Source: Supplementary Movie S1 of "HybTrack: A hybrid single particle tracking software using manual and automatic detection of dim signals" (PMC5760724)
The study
The authors present tracking software that follows particles frame by frame and asks the user to click when automatic detection is ambiguous. They test it on single mRNAs in live cultured mouse hippocampal neurons.

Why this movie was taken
It is the example dendrite used to try out the software. Neurons are from MCP × MBS mice: endogenous β-actin mRNA carries 24 MS2 stem-loops that bind MCP-GFP, so each mRNA can appear as a bright spot (grey) over a background of free MCP-GFP. Wide-field fluorescence, 1 frame per second for 470 s, clock at top right; played at 31 times real time. No drug treatment is stated for this dendrite. Upper panel: time-lapse image with detected mRNAs circled. Middle: traces over the time-averaged image. Lower: traces on a kymograph (horizontal, frames; vertical, position along the dendrite). Each colour marks one tracked particle. Axes are in pixels; no micrometre scale is shown.

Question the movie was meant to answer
How does each labelled mRNA behave over time in this dendrite, and can it be followed throughout?

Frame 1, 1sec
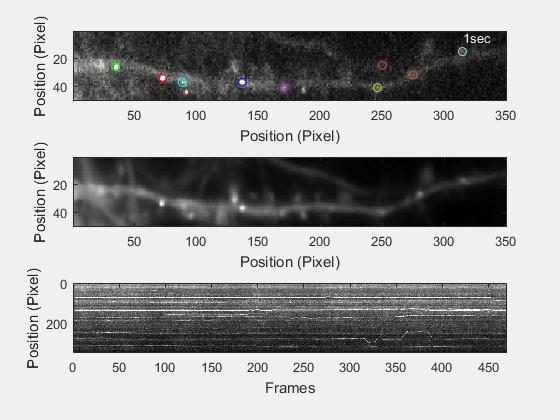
This dendrite carries β-actin mRNAs as ribonucleoprotein particles, which supply the template for making actin far from the cell body. In other work on mouse hippocampal dendrites, motors haul such particles along microtubules in both directions, with rests between runs (PMC10946522), and docking near synapses can favour local translation. Here each transcript's 24 MS2 loops gather MCP-GFP into a spot, while unbound MCP-GFP faintly fills the cytoplasm and so outlines the shaft. The recording asks which mRNAs stay anchored, which travel, and whether dim ones can be followed throughout.

At the first second, about ten particles are marked. All but one are spread along the dendrite rather than gathered at one end; a very faint one lies beside the thinner part, off the shaft and near the end of a second faint neurite, so it may not belong to this dendrite. The brightest lie in the thicker, brighter part of the shaft, probably nearer the soma; some may hold more than one mRNA, though focus also affects brightness in wide field. The thinner part holds dimmer particles that barely rise above the free MCP-GFP. Short side protrusions in the time average look like spines, but no synaptic marker confirms this.

One frame cannot show motion, but the kymograph already spans the whole recording: most tracks run flat, so most mRNAs stay put, while in the thinner part a few oblique segments after about 310 s indicate brief directed runs.

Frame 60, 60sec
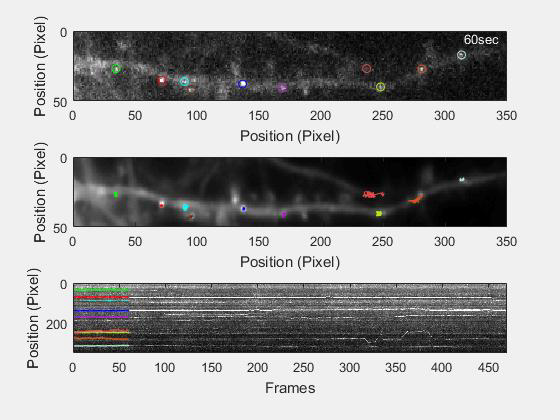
Most β-actin mRNAs in this dendrite stay held in place over the first minute: the bright particles in the thicker shaft retrace the same small spots, and their kymograph tracks stay flat. That suggests tethering, probably to cytoskeleton or a crowded local site, since a freely diffusing particle should spread out along the shaft.

One mRNA in the thinner part is looser. It jitters back and forth for about 35 s, then shifts slightly toward the thin end by about 40 s and settles there, leaving a trace stretched along the shaft. This short move is far slower than the later oblique runs, so confined diffusion or brief, weak motor pulls fit better than sustained transport.

The faint particle beside the shaft moves toward the thicker end mainly in the first 25 s, then jitters. Its dimness makes the path uncertain.

The mRNA nearest the thick end fades for a few seconds around 30 s but recovers, and it is on average as bright in the second half-minute as in the first. A brief focus change or movement in depth is enough to explain this; neither bleaching nor loss of MCP-GFP or RNA is needed.

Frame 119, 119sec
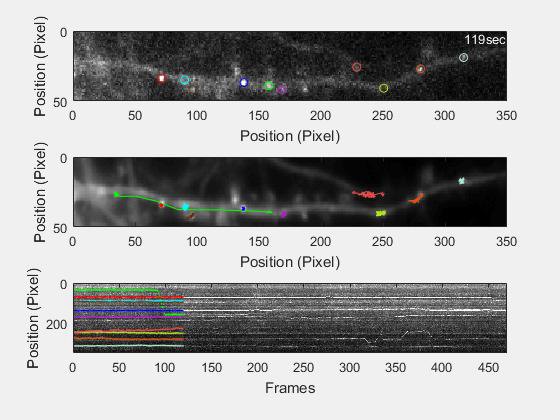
One β-actin mRNA switches from being held to being carried. The particle nearest the thick end stays put until about 91 s, then covers roughly a third of the imaged dendrite in eight or nine seconds, with perhaps one short hesitation on the way, and by 101 s it has halted beside another stationary mRNA. Speed, persistence and a path along the shaft favour motor transport on microtubules over diffusion. If the thick end faces the soma, this run is outward, but microtubules in mammalian dendrites run in both orientations (PMC5746200), so kinesin or dynein could drive it.

The traveller passes bright particles that remain fixed, so each mRNA appears to be released independently. Its original spot empties within a second as the run begins, and it is marked at successive places along the shaft nearly every second, which supports one identity, though it is faint while moving. It had dimmed between about 60 and 80 s but brightened again before leaving, so that dimming was not RNA loss, and directed runs are not confined to the thinner part.

The faint particle near the second neurite drifts slowly farther toward the thick end.

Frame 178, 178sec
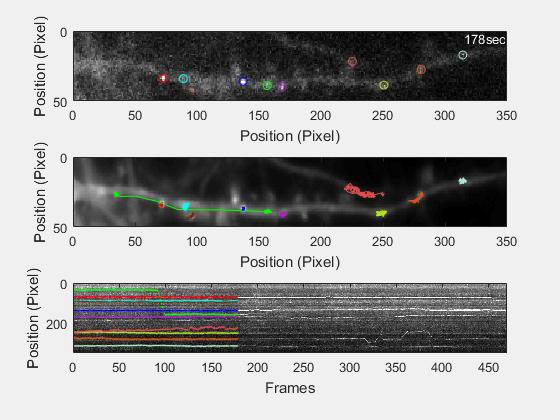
The mRNA that was carried along the shaft has settled in its new place. For almost 80 s after its run it only wobbles over a few pixels, much less than the distance it travelled, and its kymograph track stays flat. It has probably left its motor or been caught by a local anchor, perhaps actin or a crowded site, although a motor complex paused on its microtubule would look the same. The neighbouring mRNA just beyond it keeps its own position, so the two remain separate particles and do not visibly merge.

The other shaft mRNAs also stay held, and none starts a run.

The faint outlying particle is the exception. It reaches farther toward the thick end by about 150 s, turns back by 168 s, then reverses again, so it now wanders back and forth rather than only drifting. Its trace lies along the second neurite, strengthening the case that it belongs there, but its dim signal leaves some of this motion open to localisation error.

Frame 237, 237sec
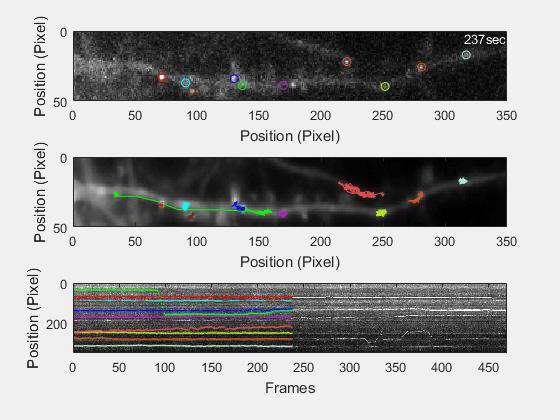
The mRNA carried along the shaft earlier was paused, not permanently anchored: it starts to reverse. It steps a little toward the thick end at about 190 s and holds there until about 206 s, when its spot fades into the free MCP-GFP. Its mark then moves on toward the thick end between 210 and 217 s and stops where its bright neighbour had been, but with almost no spot visible on the way, this second part is inferred. A weak or intermittent motor pull or local diffusion would fit a real move; loss or defocus of the traveller is also possible.

That bright neighbour, fixed for three minutes, loosens too. It flickers toward the thick end from about 191 s, is back by 204 s, then leaves at 216–217 s and stays at the base of a side protrusion. If this is a spine, the mRNA may be docking near a synapse, but no marker shows this or any translation. The traveller's mark arrives at the vacated place in the same second, so an identity swap or mix-up cannot be excluded.

At 236–237 s the next mRNA toward the thin end makes a short hop outward: its old site is empty and a spot appears just beyond, outside the mark. The other shaft mRNAs stay held.

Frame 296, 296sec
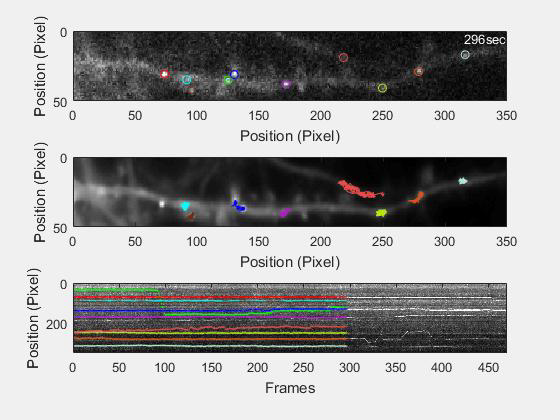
The mRNA assigned to the earlier outward run changes sides. Its mark sits beside the bright neighbour until 279 s, then within one second jumps past that neighbour to its other side, closer to the thick end, where a faint spot stays. A step that fast could be a motor pull, but the spot barely rises above the free MCP-GFP before the jump, so this may equally be a different dim particle taken for the first.

The neighbour stays at the base of the side protrusion. Retention near a spine is plausible, but unproven.

The mRNA that hopped outward comes partway back by about 247 s, moves out again by 255 s, rests there until about 280 s, then eases back to near its old site by 296 s. It therefore explores a short stretch of shaft, which suggests loose tethering or confined diffusion rather than a run.

The bright mRNA nearer the thick end shifts slightly at 274–281 s and recovers, while its neighbours do not move with it. The particle on the second neurite still wanders until about 265 s, then moves little. The other shaft mRNAs remain held; their changing brightness probably reflects focus.

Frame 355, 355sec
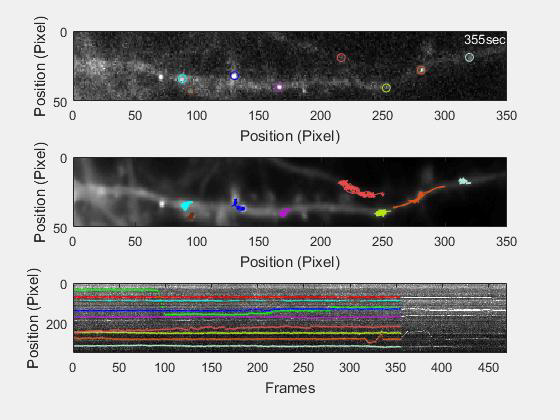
A β-actin mRNA in the thinner part of the dendrite leaves its site, travels both ways along the shaft and comes home. It departs at 317 s, runs outward for about five seconds, pauses there until 328 s, then runs the other way through its own starting place without stopping, lies well toward the thick end by 333–334 s, and is home by 336 s, where it remains. This confirms the oblique kymograph segments noted at the start. Such quick excursions along the shaft, with reversals, fit microtubule transport with opposing motors, or switching between oppositely oriented tracks, better than free diffusion. Its return suggests a preferred docking site, though one round trip could be chance.

It approaches the next held mRNA toward the thick end without stopping there, and that one, by now very faint, shows only jitter.

The mRNA assigned to the first long run stays faint beside its neighbour and edges closer to it by 354 s. At 355 s its mark and that of the bright mRNA nearer the thick end both drop out, as they also do together for single seconds earlier, while the bright spot stays in place; this is a display gap and shows no departure or dissociation. The next mRNA outward begins a small shift toward the thick end after about 350 s.

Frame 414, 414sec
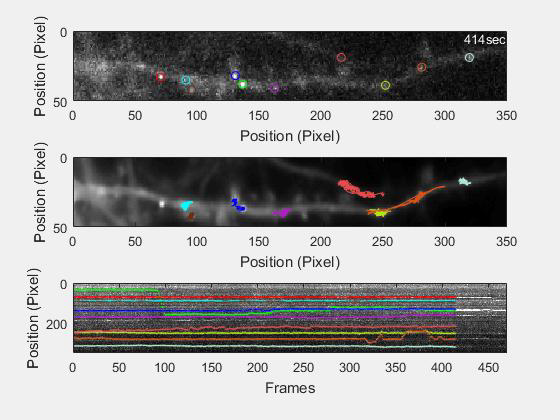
The mRNA in the thinner part makes a second, longer excursion and again returns home, which strengthens the idea of a preferred docking site. It leaves at 356 s and within about six seconds covers a tenth of the imaged dendrite toward the thick end, reaching the next held mRNA. It stays there for about 20 s, creeping slightly farther toward the thick end, then runs back from 384 s, halts for some three seconds short of its site, and is home by 392 s. At 396–399 s it revisits that same halting place and returns by 403 s. Fast runs in opposite directions, separated by pauses, fit motor transport with reversal, and the repeated halt hints at a second local stopping point. The mark of the faint held mRNA follows the visitor during its stay and goes back afterwards; only one clear spot is present, so this is probably the tracker rather than shared movement.

The faint mRNA beside the bright neighbour is still marked. It slips beneath that neighbour at 364–372 s, moves outward, and from about 386 s a much brighter spot rests close to where the neighbour sat for three minutes. This may be a reusable anchoring site, but the change in brightness and the close passage leave identity open.

The next mRNA outward dims and completes a slight shift toward the thick end by 365 s, staying there. The other shaft mRNAs remain held.

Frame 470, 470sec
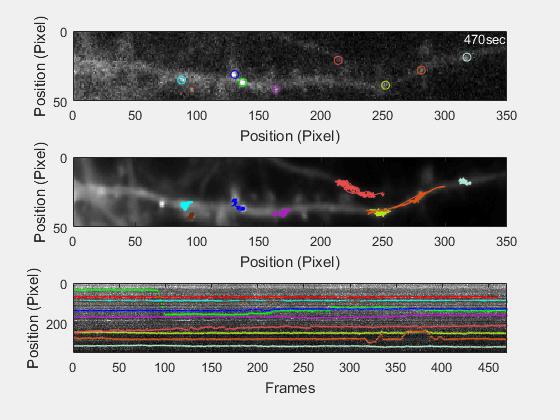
A bright β-actin mRNA in the thicker shaft, held for about seven and a half minutes, is finally released. It brightly occupies its site until 453 s, is displaced outward at 454 s, and within a second or two its place is empty while the next held particle's site brightens. Its mark lingers on the empty site until 460 s, then jumps outward onto that next particle and disappears by 464 s. The abrupt step after such long retention suggests loss of an anchor followed by a motor pull, though local diffusion could cover this distance. The spot where it arrived is dimmer than the released mRNA had been, so it may have joined the particle there and gone partly out of focus, run on unseen or been lost; the near overlap leaves its identity uncertain.

The mRNA that made two excursions stays at its home site, and the pair near the side protrusion also stays put. Over the recording, most mRNAs are held most of the time, with rare, brief, apparently independent releases. Most can be followed throughout, but dimness and close encounters weaken some identities.

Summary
Β-actin mRNAs in this dendrite spend most of their time held in place, with rare, apparently independent releases. About ten particles are marked at 1 s, and most keep flat kymograph tracks, which suggests tethering. The particle nearest the thick end stays put until about 91 s, then covers roughly a third of the imaged dendrite within nine seconds and halts by 101 s; microtubule motors are the likely cause. It steps slightly back at about 190 s and fades at about 206 s; its mark later moves farther back (217 s, and by a one-second jump at 280 s), then outward from about 370 s, but these later moves rest on very faint signal. Its bright neighbour, fixed for three minutes, settles at the base of a side protrusion from 217 s. An mRNA in the thinner part makes two excursions (317–336 s and 356–392 s), returning to its site each time, and a brief third displacement at 395–403 s. A faint particle, probably in a second neurite, wanders back and forth with net displacement toward the thick end, mostly before 240 s. At about 454 s a long-held bright mRNA leaves its site.

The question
The movie answers this partly. It clearly shows that most labelled mRNAs are stationary, a few switch between rest and quick runs, and one wanders: compare 1, 119, 237 and 355 s, and the complete kymograph at 470 s. Most particles can be followed almost throughout; the marks missing at 355 s are a single-second gap, not lost mRNAs. The first long run is marked at nearly every second, so its identity is fairly secure. Identity is weaker where the traveller fades and passes its neighbour (206–386 s), where two mRNAs meet in the thinner part and only one clear spot is present (361–385 s), and at the final release, where the mark stays on an empty site until 460 s, after the spot has already moved, and the kymograph track ends. One dendrite without a size scale, motor label or synaptic marker cannot give calibrated speeds, mechanism or run frequency.

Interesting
First, the mRNA in the thinner part returns to its site after both excursions and halts twice at the same place nearby. This could mean preferred docking sites. Confidence is moderate that it returns, low on cause, since so few trips could be chance. Longer recordings with a synaptic marker, compared with simulated random runs, would test this.

Second, a spot assigned to the traveller ends close to where its neighbour sat for three minutes, while that neighbour rests at a possible spine base. A local anchor might be reused by different mRNAs. Confidence is low: the final spot is much brighter than the traveller was after its run, so the two identities could have swapped or a different particle been followed. Two-colour or photoconvertible labelling would settle identity; a spine marker and mild actin disruption would test anchoring.

Third, an mRNA in the thinner part reverses direction, sometimes after pauses, while nearby ones stay held, and its runs are about half as fast as the first long run, or slower. In other hippocampal dendrites β-actin mRNAs run equally often both ways (PMC10946522). Opposing motors on one particle, or switching between oppositely oriented microtubules, could explain this. Confidence is fairly high for reversal, low for mechanism. Imaging with microtubule plus-end markers and acute kinesin or dynein inhibition would help separate these.

